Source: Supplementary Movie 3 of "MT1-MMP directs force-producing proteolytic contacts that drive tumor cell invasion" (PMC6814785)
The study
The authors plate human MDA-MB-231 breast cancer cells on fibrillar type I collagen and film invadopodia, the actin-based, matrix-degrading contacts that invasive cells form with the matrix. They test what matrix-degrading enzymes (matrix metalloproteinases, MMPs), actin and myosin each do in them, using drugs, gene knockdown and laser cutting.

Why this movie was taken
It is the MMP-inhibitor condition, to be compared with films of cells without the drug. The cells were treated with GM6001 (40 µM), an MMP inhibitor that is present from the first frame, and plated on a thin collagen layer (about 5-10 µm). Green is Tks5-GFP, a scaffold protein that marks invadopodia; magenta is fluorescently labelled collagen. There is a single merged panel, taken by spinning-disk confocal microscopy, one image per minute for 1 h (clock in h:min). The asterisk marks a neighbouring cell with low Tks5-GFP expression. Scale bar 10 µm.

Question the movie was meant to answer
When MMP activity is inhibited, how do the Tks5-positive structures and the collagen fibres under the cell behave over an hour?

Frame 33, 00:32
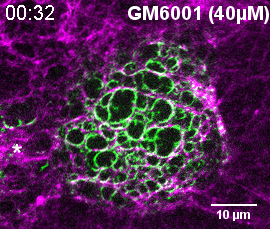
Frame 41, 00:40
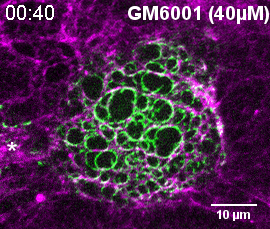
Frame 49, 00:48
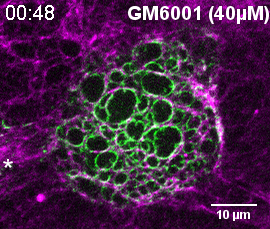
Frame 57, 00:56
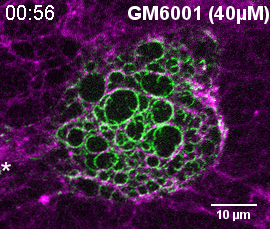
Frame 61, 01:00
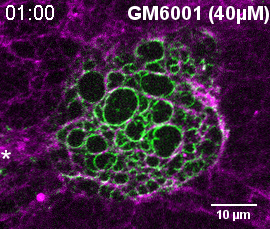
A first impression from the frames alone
A ring widens by taking space from neighbouring compartments, not by opening its outer envelope. Seen: the main lobe grows from about 6 to 8 µm. First the right wall moves at the expense of a small compartment. Then the left partition crosses about 1 µm and meets the upper stretch of an outer left rim that holds. Much of the increase in 'ring diameter' is therefore transferred area, with little new opening of the matrix. The wall becomes smoothly convex and the losing compartment shrinks to a sliver, as in a coarsening foam. Known: shared walls under tension move when pressure or tension is unbalanced. Inference: membrane or cortical tension plus actin assembly could shift the partition without any proteolysis. If this is common, ring diameter alone would overstate matrix expansion under MMP inhibition.

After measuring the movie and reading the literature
One invasive ring widens by squeezing its neighbours
In the last 20 minutes under one cancer cell treated with a protease inhibitor, the largest invasive ring widened mostly by pushing thin collagen strands it shared with small neighbouring rings; one ring in one untreated cell did the same, so the drug is not needed, and how common this is remains untested.

When MMPs are blocked, rings under these cells still widen slowly. The question was whether the largest ring really opens matrix or takes space from its neighbours. The evidence is one ring in one treated cell, and one ring in one untreated cell.

In the last 20 minutes the treated ring mostly takes space. Across its middle it widens by 1.2-1.6 µm in Tks5 and collagen, while the outer collagen rims on the same line change by about 0.1 µm. Its area rises by 8.5 µm² and the two left compartments lose 4.9; a second segmentation finds no net gain of ring plus neighbours (+7.5 vs -1.4). Drift is negligible.

Several results limit this. Between frames 15 and 41 the same ring grew by 4.2 µm² while ring plus neighbours grew by 6.4, so transfer is a phase, not a rule. The envelope is not inert: top and bottom open slightly, and the upper-left rim moves inward to meet the partition. The right-hand neighbour narrows but does not measurably lose area. Across Movie 3, 4 of 5 usable growing ring-intervals fit transfer, but the measure is too noisy to call it common.

The wall that moves is not bare membrane. It carries a collagen strand over its upper part that travels with Tks5 and closes against the outer rim. This fits a ring pushing a weak internal fibre onto the next one, and force is known to survive GM6001 (Supp. Fig. 6). But Tks5 is not clearly on one side of the partition, so pushing is inferred, and a foam-like process is not excluded. The test that would decide, cutting a partition, has not been done here, and there is one focal plane.

The drug is not needed. In the untreated film a collagen-backed partition crosses about 4 µm to a steady rim; the lobe grows from 5.3 to 9.2 µm while the envelope ends where it began, and the sibling loses 18.8 µm² as the lobe gains 26.1. Whether proteolysis is needed is not settled, because some rupture persists under GM6001.

The source paper shows this ring in Fig. 6b without comment. Its expansion rate uses diameter along a line, which would count transfer as expansion. Pushing and inter-fibre sliding are already its explanation, and fibre merging under load is known. What is new is a narrow caution about ring diameter, from two rings.

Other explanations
1. Foam-like coarsening from membrane or cortical tension or pressure (about 15%). For: smooth convex wall, shrinking neighbour; compartments over 15 µm² gain a mean 1.5 µm² per interval (11-12 min; n=24) and those of 8-15 µm² have median -0.4; count 62→50 and mean area 7.0→8.6 µm²; partition Tks5 not clearly one-sided. Against: walls are collagen-backed; no overall relation of size to growth (Spearman 0.03, p=0.74, n=162; segments include interstices); the same ring grew with its surroundings in frames 15-41. Not excluded.
2. Focus change or fibres overlapping at different depths (about 10%). For: one plane, collagen signal falls (mean 105→61). Against: opposite walls move apart continuously in both channels while nearby rims stay put. A z-stack is needed.
3. Residual proteolysis or rupture (about 5%). For: 0.4 ruptures/cell/h remain with GM6001 (Fig. 5f). Against: continuous motion, no gap or fast recoil seen.
4. Drift or scaling (<1%): a check.

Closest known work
Nearest: PMC6814785 (source, opened): same ring; collagen-backed invadopodia push outward, more slowly with GM6001. New here: separating exchange with neighbouring rings from opening of the outer envelope, in 2 rings.
PMC5635002 (opened in passages): collagen remodelled by cell traction, modelled with fibre sliding and merging. Same: fibre merging under load. Differs: contraction at cell scale.
PMC7480108 (opened in passages): Tks5/FGD1 invadopodia push collagen; no transfer in passages read.
PMC4370635 (opened in passages): expanding ventral actin rosettes in MDA-MB-231, merging with peripheral membrane; no collagen strands.
PMC5765046 (abstract only): podosome rosette fission.

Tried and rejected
First watershed: broke at frames 60-61 and 32 from seeds inside the lobe. Polar contour: bottom sector jumps across a bump and inflates gain by 4.2-4.8 µm²; only the right sector used. Collagen-only watershed: lost the upper-left sliver at frames 58-61. Tks5-to-collagen offset: inconclusive. Coarsening test: mixed. Central ring as control: track jumped 3.6→5.2 µm. Two failed runs, no output. All-ring transfer test: excluded one ring split in two (ids 26/31) and edge interstices (ids 84, 88); union measure unusable in Movie 1, where neighbours include unbounded outside regions.

